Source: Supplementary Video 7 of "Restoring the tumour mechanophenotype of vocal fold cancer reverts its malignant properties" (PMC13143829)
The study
The authors use patient-derived vocal fold cancer cell lines from an early (T1, mobile vocal fold) and an advanced (T3, immobile vocal fold) tumour, and ask how the matrix, substrate stiffness and mechanical stimulation affect their growth, movement and signalling.

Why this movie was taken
It belongs to a proliferation assay in which T1 or T3 cells were seeded as single cells on hydrogels of different stiffness (0.5 to 50 kPa) or on plastic, coated with collagen I and fibronectin or with Matrigel (mainly laminin and collagen IV). This one shows T1 cells (UT-SCC-11, human glottic laryngeal cancer), with no drug treatment mentioned, on the softest gel, 0.5 kPa, coated with Matrigel. It is a single panel of label-free, greyscale transmitted-light images; no fluorescent marker is used. Incucyte ZOOM, ×10, one image every 2 h for 116 h; the file seems to repeat each time point over several frames. The methods say the medium was changed every second day. No clock or scale bar is visible in the frames supplied.

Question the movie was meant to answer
How do the number, shape and arrangement of T1 cells change, if at all, over several days on a 0.5-kPa Matrigel-coated gel?

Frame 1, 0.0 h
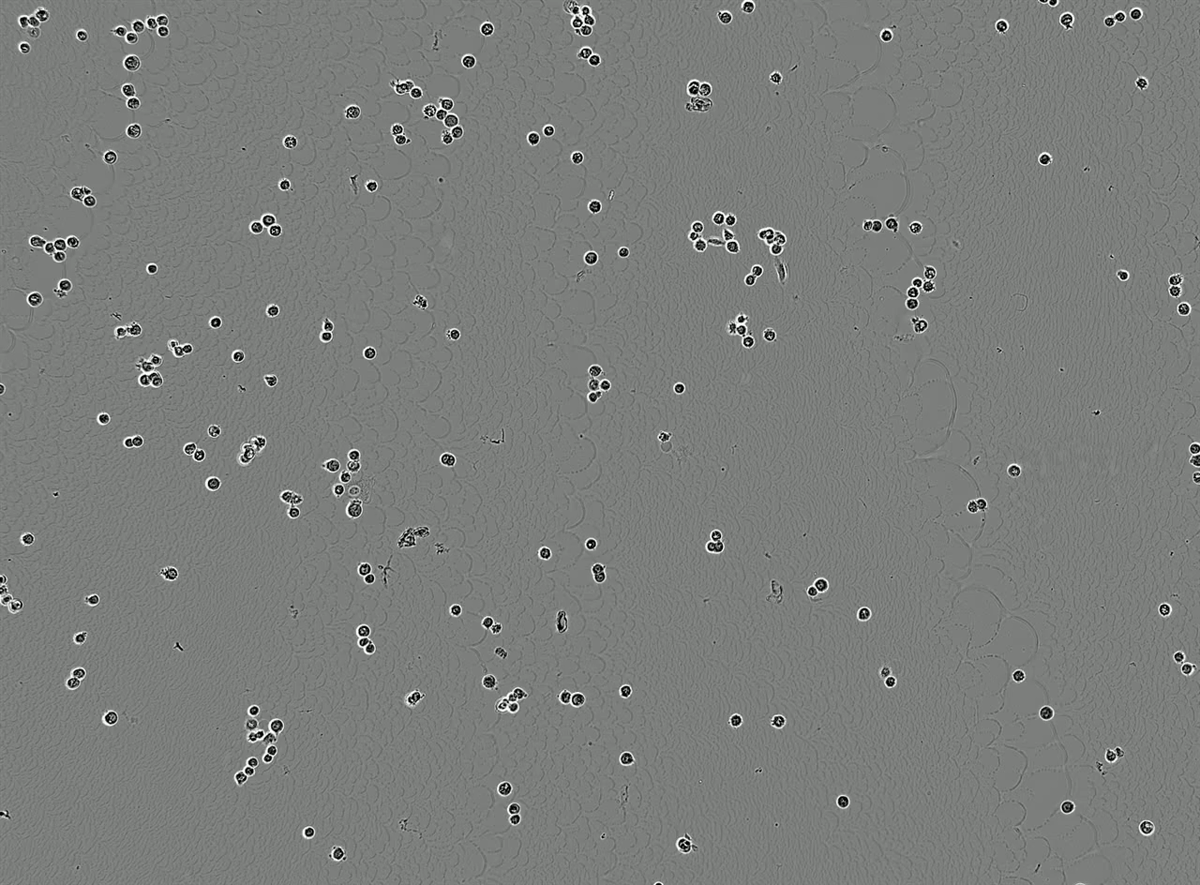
These are human vocal fold squamous carcinoma cells at the start of a contest between adhesion to the matrix and adhesion to each other. Epithelial cells of this type normally grip laminin through integrins such as α6β4 and α3β1, and collagen IV through others. They spread by pulling on those attachments with actomyosin, and bind neighbours through E-cadherin and desmosomes. A 0.5 kPa gel yields under traction, so in many epithelia soft substrates limit spreading, weaken growth signals that depend on tension, and favour cell-cell cohesion. The Matrigel coating supplies ligands, so the experiment asks whether T1 cells can still spread, divide and organise when ligand is present but resistance is low.

At this moment almost every cell is rounded, compact and bright-rimmed. Only a couple of cells in and beside the large central group are elongated. In the companion film of T1 cells on a 50 kPa Matrigel-coated gel, most cells are already spread in the first frame, so roundness here is probably more than recent seeding, although the seeding times could differ. Most cells sit singly, in pairs or in loose groups of up to about ten, whose members keep distinct outlines, so they have not compacted into colonies; these groups probably reflect incomplete dissociation or settling together. A few have knobbly edges, perhaps blebs or early protrusions, and ragged bodies nearby are probably dead cells or debris. The scalloped background is probably gel or coating texture.

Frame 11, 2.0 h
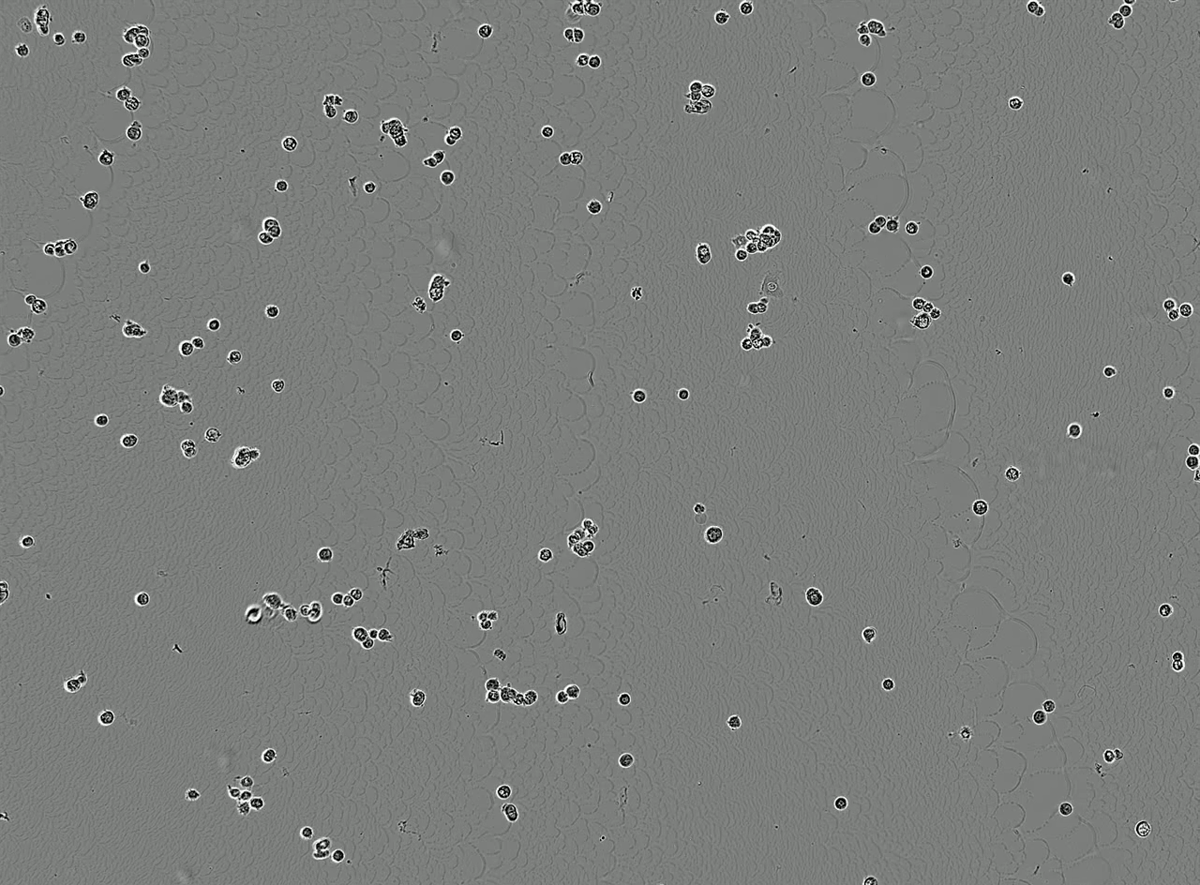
Adhesion is still weak for much of the population: several rounded cells and loose groups have left their places and others have appeared many cell diameters away, while debris on the gel has stayed put. Cells this round, without resolved lamellipodia, are unlikely to crawl so far in 2 h, so passive rolling or drifting probably dominates. Other single cells have barely moved, suggesting firmer early attachment, although they remain round.

Where cells meet, some are now staying together. Several groups have drawn into tighter clumps with less distinct outlines, probably as E-cadherin contacts form and cortical actomyosin pulls neighbours together, though drift may have brought them into contact.

Two cells among the central groups are now flat, with the nucleus visible in the broader one. The broader one lies close to where an elongated cell was at 0 h; the other, smaller and ruffled at its edge, sits against the group that is forming the upper central cluster. Spreading is therefore possible on this gel, but rare so far. No clear rise in cell number is visible.

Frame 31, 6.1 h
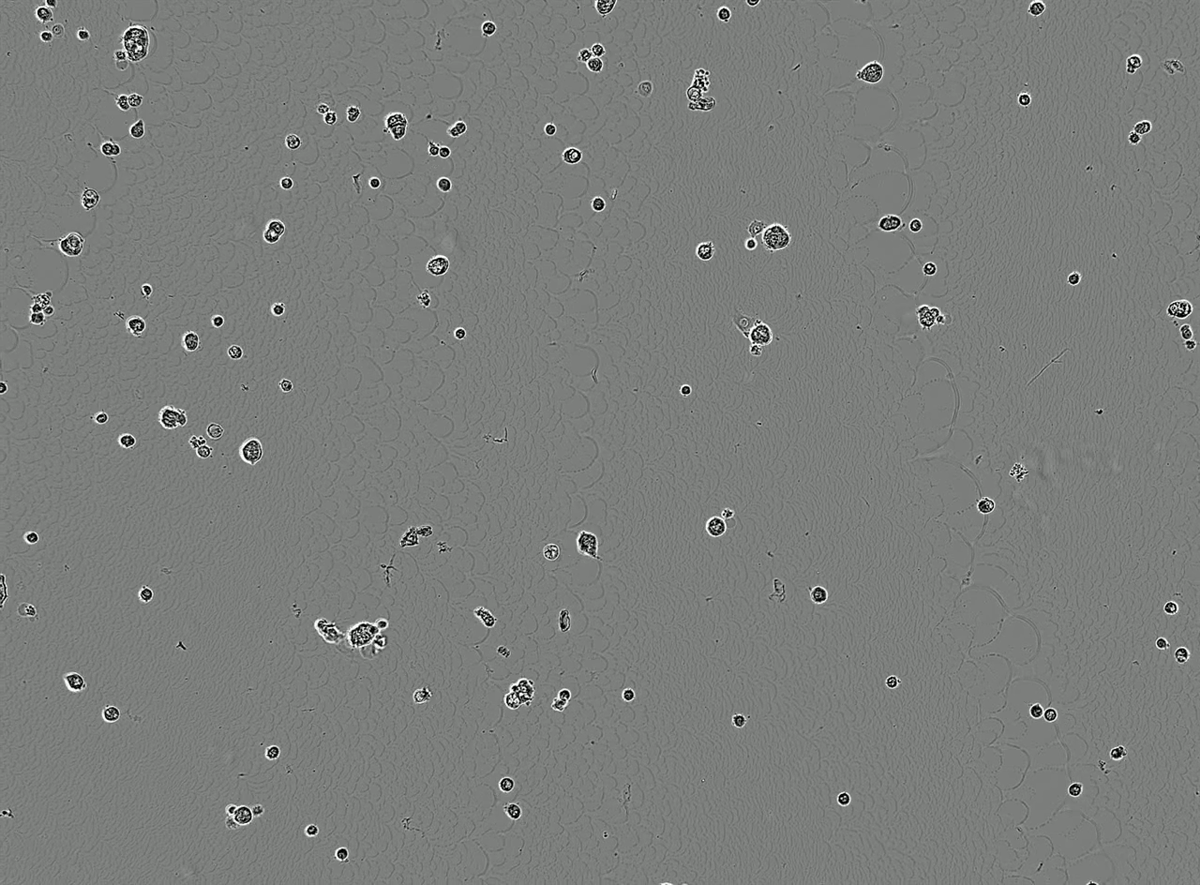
Cell-cell cohesion is now winning over spreading. Loose groups whose members had distinct outlines have compacted within hours into rounded, smooth-edged aggregates: the largest central group has become a near-spherical ball, a row of three has become one ovoid, and a chain of five has folded into a clump. This supports the earlier idea of strengthening contacts, probably E-cadherin adhesion coupled to cortical actomyosin, which shrinks free surface where the gel offers little resistance.

Neighbouring groups are also merging. One string of cells met another group, formed a straggling network by about 4 h, then drew into dense lumps by 6 h, suggesting active pulling after drift brought them together. The two flat cells do not round up: one narrows to a spindle at about 4 h and is broad again at 6 h against the lower central cluster, and the other stays flat beside the upper one. They probably hold both the matrix and their neighbours.

Many isolated cells remain round and nearly in place, so roundness is outlasting initial settling. At least one has become ragged and granular, probably dying. Fewer separate bodies, about 100 instead of 120, largely reflect merging; no division is evident.

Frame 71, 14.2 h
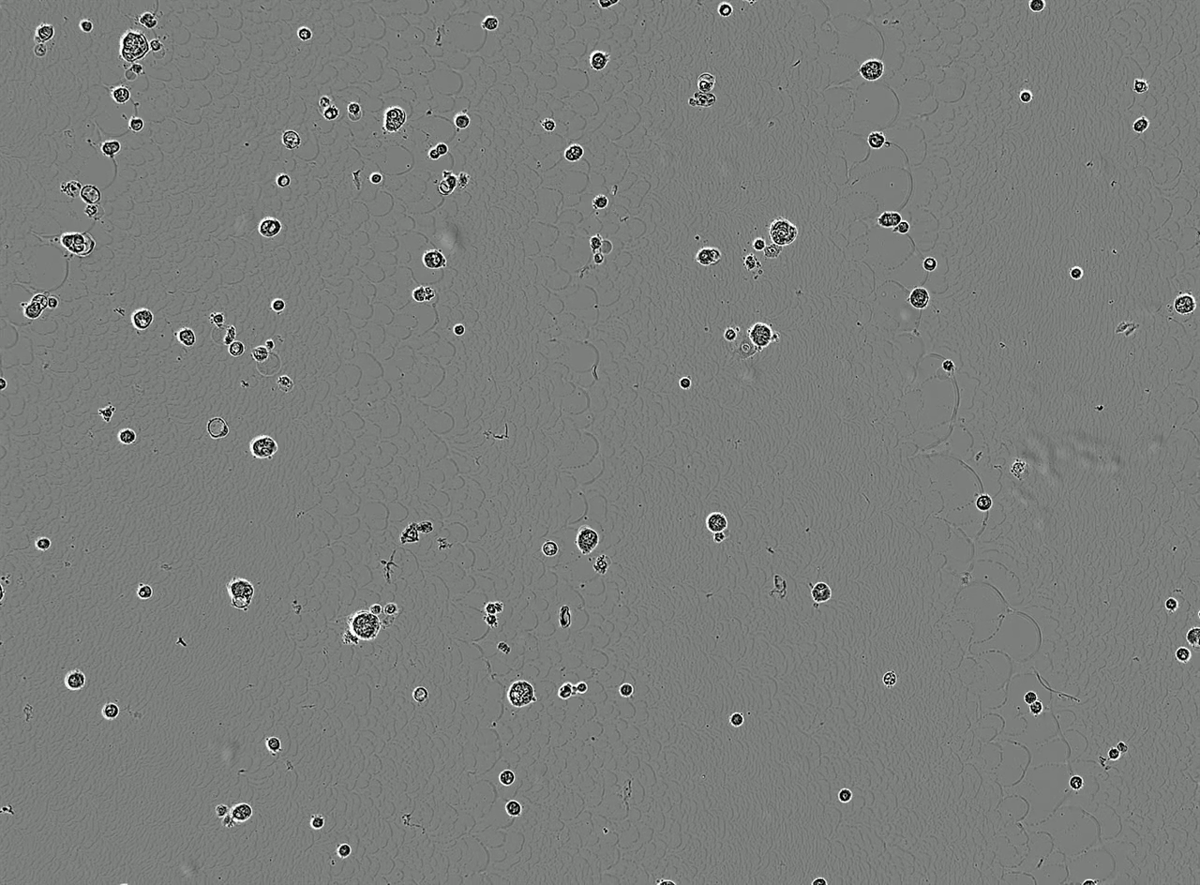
Aggregation is now the main route to larger structures, and it works by fusion as much as by compaction. The neighbouring lumps of the former straggling network joined by about 9 h and then rounded into one ball. The lumpy group below and to its side became a smooth sphere more gradually, as did a row of three. This fits strengthening cadherin contacts under cortical tension.

These aggregates are still poorly anchored. One travelled many cell diameters between about 7 and 10 h, apparently meeting a few small cells on the way, then stayed put. So compact shape does not mean firm adhesion, and passive rolling still brings partners together.

Spreading remains exceptional and confined to cells at the edge of aggregates. Both central clusters keep one flat cell with its nucleus visible, and each has shifted to another side of its cluster by 12–14 h. The newly fused lower-left ball also carries a long narrow projection at 8–10 h, perhaps a stretched cell, which is gone by 14 h. Losses are clearer. One previously granular cell has become a pale, thin-rimmed shell, probably swollen and dying, another has turned ragged, and a third bears a large clear bubble. Many single cells persist round, perhaps short of adhesion-dependent survival signals. No division is evident.

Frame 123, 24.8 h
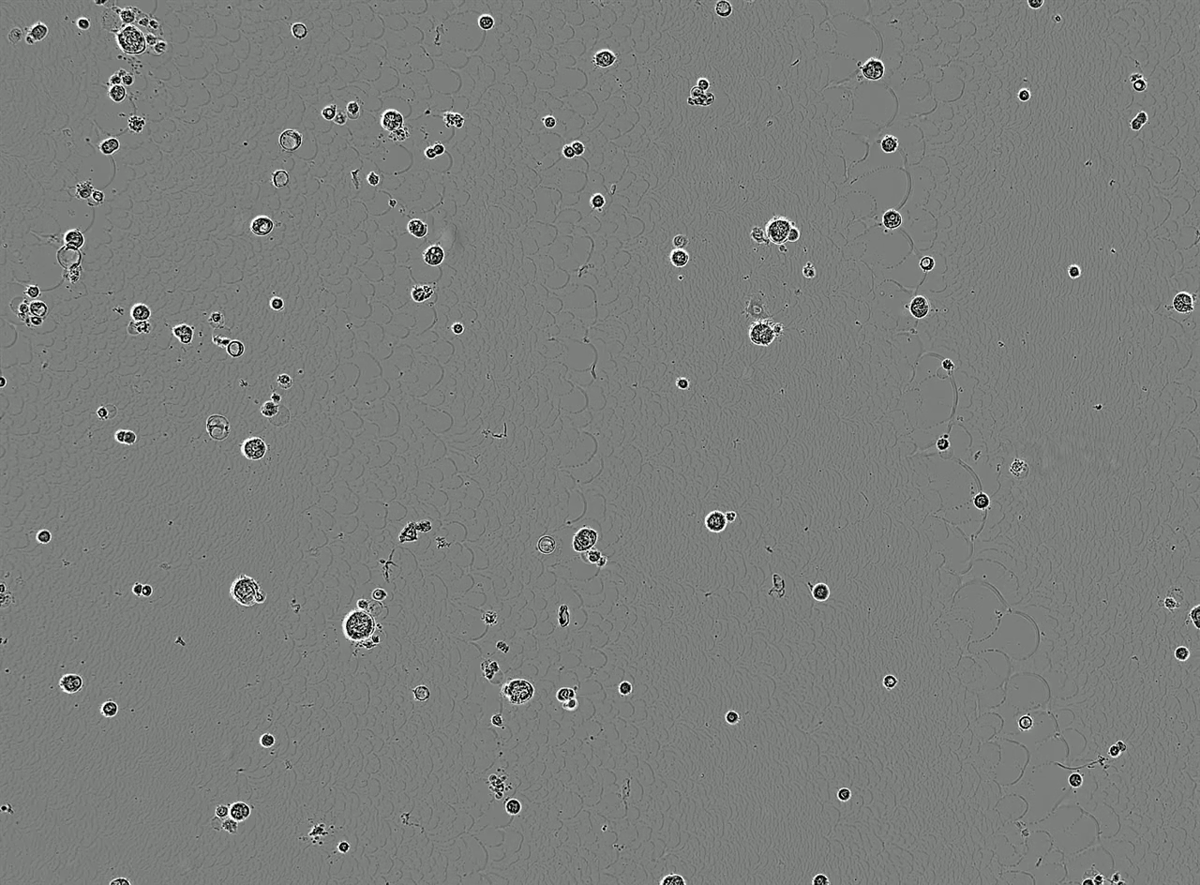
The population is now showing its first likely division, alongside continuing death. One isolated round cell in the lower left, nearly still for hours, becomes a touching pair of smaller bodies by 24.8 h, with no partner seen approaching. Division is the likeliest reading, although 2 h sampling cannot exclude a cell drifting in. If so, T1 cells can divide without visible spreading on this soft gel. Other two- or three-lobed bodies seen at 18–25 h are less secure: at least two of them had formed when touching cells closed together in the first hours, so old partners may simply be loosening.

Aggregates are remodelling too: some smooth into rounder balls, while others acquire small or ragged bodies at their edges, perhaps by shedding dying cells. One ovoid cluster beside the scalloped matrix breaks its outline by 17.7 h, then carries a clear, swelling, thin-walled bubble and debris, probably from a dying cell. Elsewhere, a round cell disintegrates into granules near 23–25 h, suggesting apoptosis. A lone cell in the upper left instead clears and widens into a pale disc with a thin rim, as if filling with fluid.

The rare spread cells keep changing place and shape: the one at the lower central cluster draws out as a spindle on another side at about 19.5 h and is flat again by 24.8 h, probably pulling on the Matrigel ligands, and the one at the upper cluster is still there.

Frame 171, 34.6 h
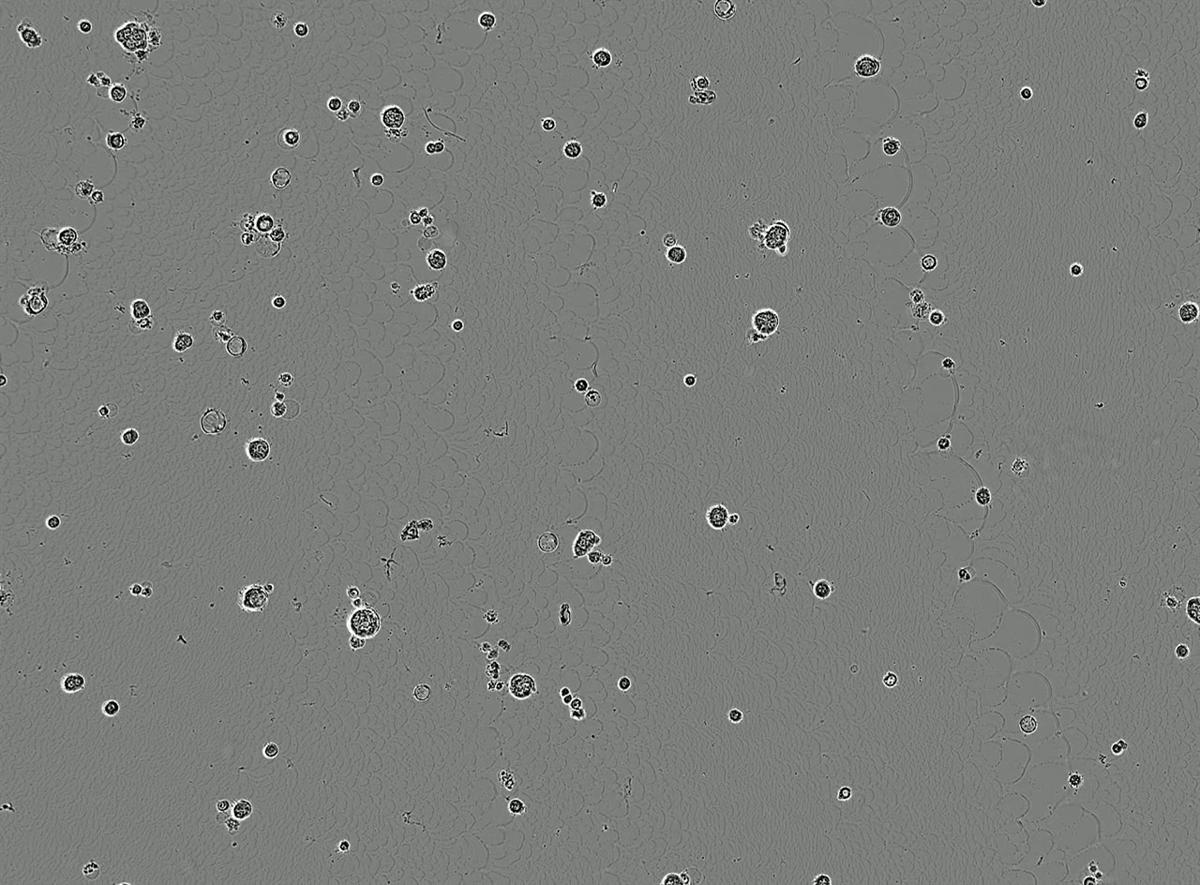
Division and cohesion are now working together, so proliferation adds cells without adding spread cells. An isolated round cell that had sat alone splits into two equal touching bodies by 26.5 h, which then draw back into one round outline by 28.5–29.7 h. The daughters probably stay bound and compact through cadherin contacts and cortical tension. Other doublets also close into single compact bodies, so counting outlines understates cell number.

Death offsets these gains, even after division. The pair first seen at 24.8 h closes into one outline at 26.5 h, opens again, and by about 31 h is one small round cell beside a granular remnant, so one probable daughter seems to have died. One large round body, intact until 28 h, breaks out small bodies and a thin-walled bubble by 29.7 h and is ringed by remnants by 33 h. A neighbouring group fragments from about 31 h, suggesting apoptosis.

The flat cell of the lower central cluster shows only as a thin sheet at its side at 26.5 h, seems folded over the cluster near 29 h, and is not resolved by 34.6 h as the cluster rounds into a smoother ball. Folding would fit a cell held more firmly by its neighbours than by the gel. The flat cell beside the upper cluster is still spread, with its nucleus visible, at 34.6 h. New round cells still appear in empty places, so anchorage remains weak.

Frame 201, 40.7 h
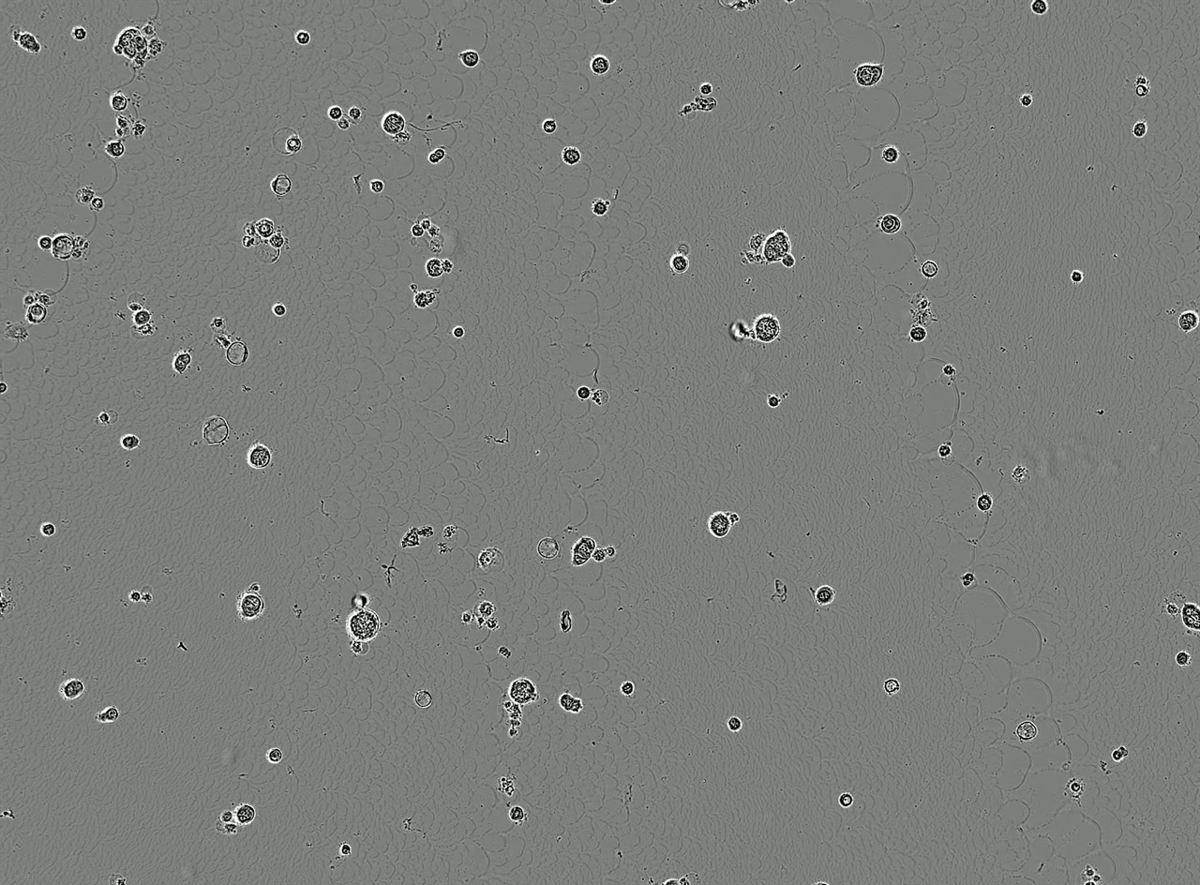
Cells already in contact are still compacting, but their grip on the gel remains weak. A row of about four cells near the lower central sphere contracts into two touching lumps by 36.6 h and one lobed body by 40.7 h, again fitting cadherin contacts under cortical tension. The large spheres hardly change size, so this interval shows no clear growth inside them. A little spreading persists: the flat cell beside the upper central cluster keeps its nucleus in view to 40.7 h, and one lone cell in the lower left, round until 36.6 h, draws out a tapered process by 38.7 h and holds it, probably a protrusion finding some purchase on the gel.

The string of small bodies attached to that lower sphere swings to another side between about 37.6 and 38.7 h, perhaps because the sphere rolled with its remnants tethered. Between 39.7 and 40.7 h several pale or ragged bodies arrive, others vanish, and two blurred bodies sit above the focal plane beside aggregates. This sudden reshuffling suggests loosely held or dying cells were lifted and redeposited, possibly by a medium change, rather than newly born.

Death continues: beside the scalloped matrix, part of a cluster has broken into granules next to an intact round cell.

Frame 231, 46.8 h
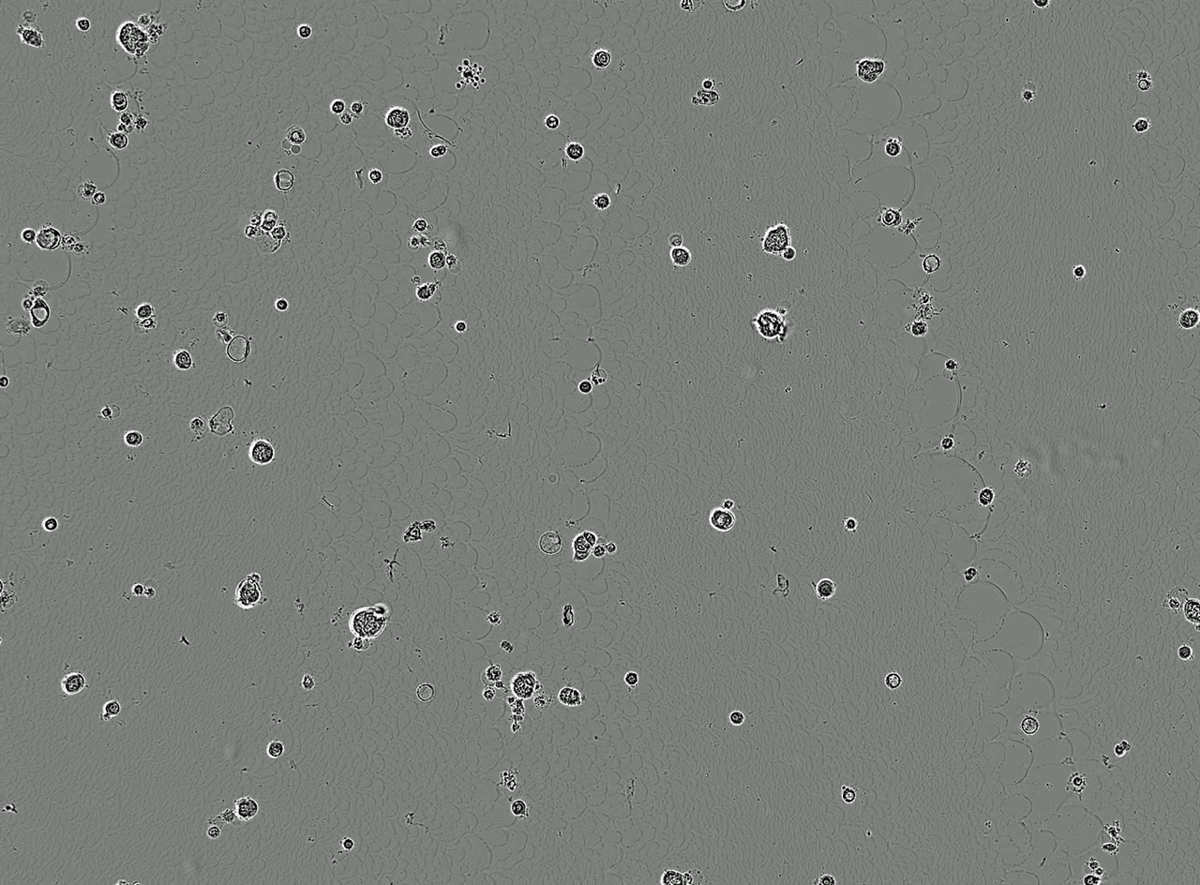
Aggregates are now capturing loose material while individual cells keep dying. The two blurred bodies beside the large spheres are gone by 42.7 h, as each sphere gains a lobe or loses its round outline. The floating bodies probably settled onto them and stuck, although some could have drifted away. Ragged material then gathers around the central sphere and is mostly gone by 46.8 h, so capture does not always lead to stable incorporation.

Around 42.7 h a pale shell vanishes and a loose trio apparently moves beside the lower sphere. This second reshuffle makes weak anchorage in moving medium as plausible as the single medium change suggested earlier.

Established contacts still compact: the short row beside that sphere becomes one rounded body. Meanwhile, one isolated cell, intact at 43.8 h, is ragged by 44.8 h and scattered granules by 46.8 h, consistent with apoptosis. A large, pale shell crumples, probably after losing membrane integrity.

Spreading stays rare and labile. The flat cell beside the upper central cluster is gone by 42.7 h, detached or covered. A flat cell with a visible nucleus is again seen at the lower central cluster at 44.8 h, probably the earlier one unfolding. The lone tapered cell in the lower left shortens its process by 46.8 h. No division is clear.

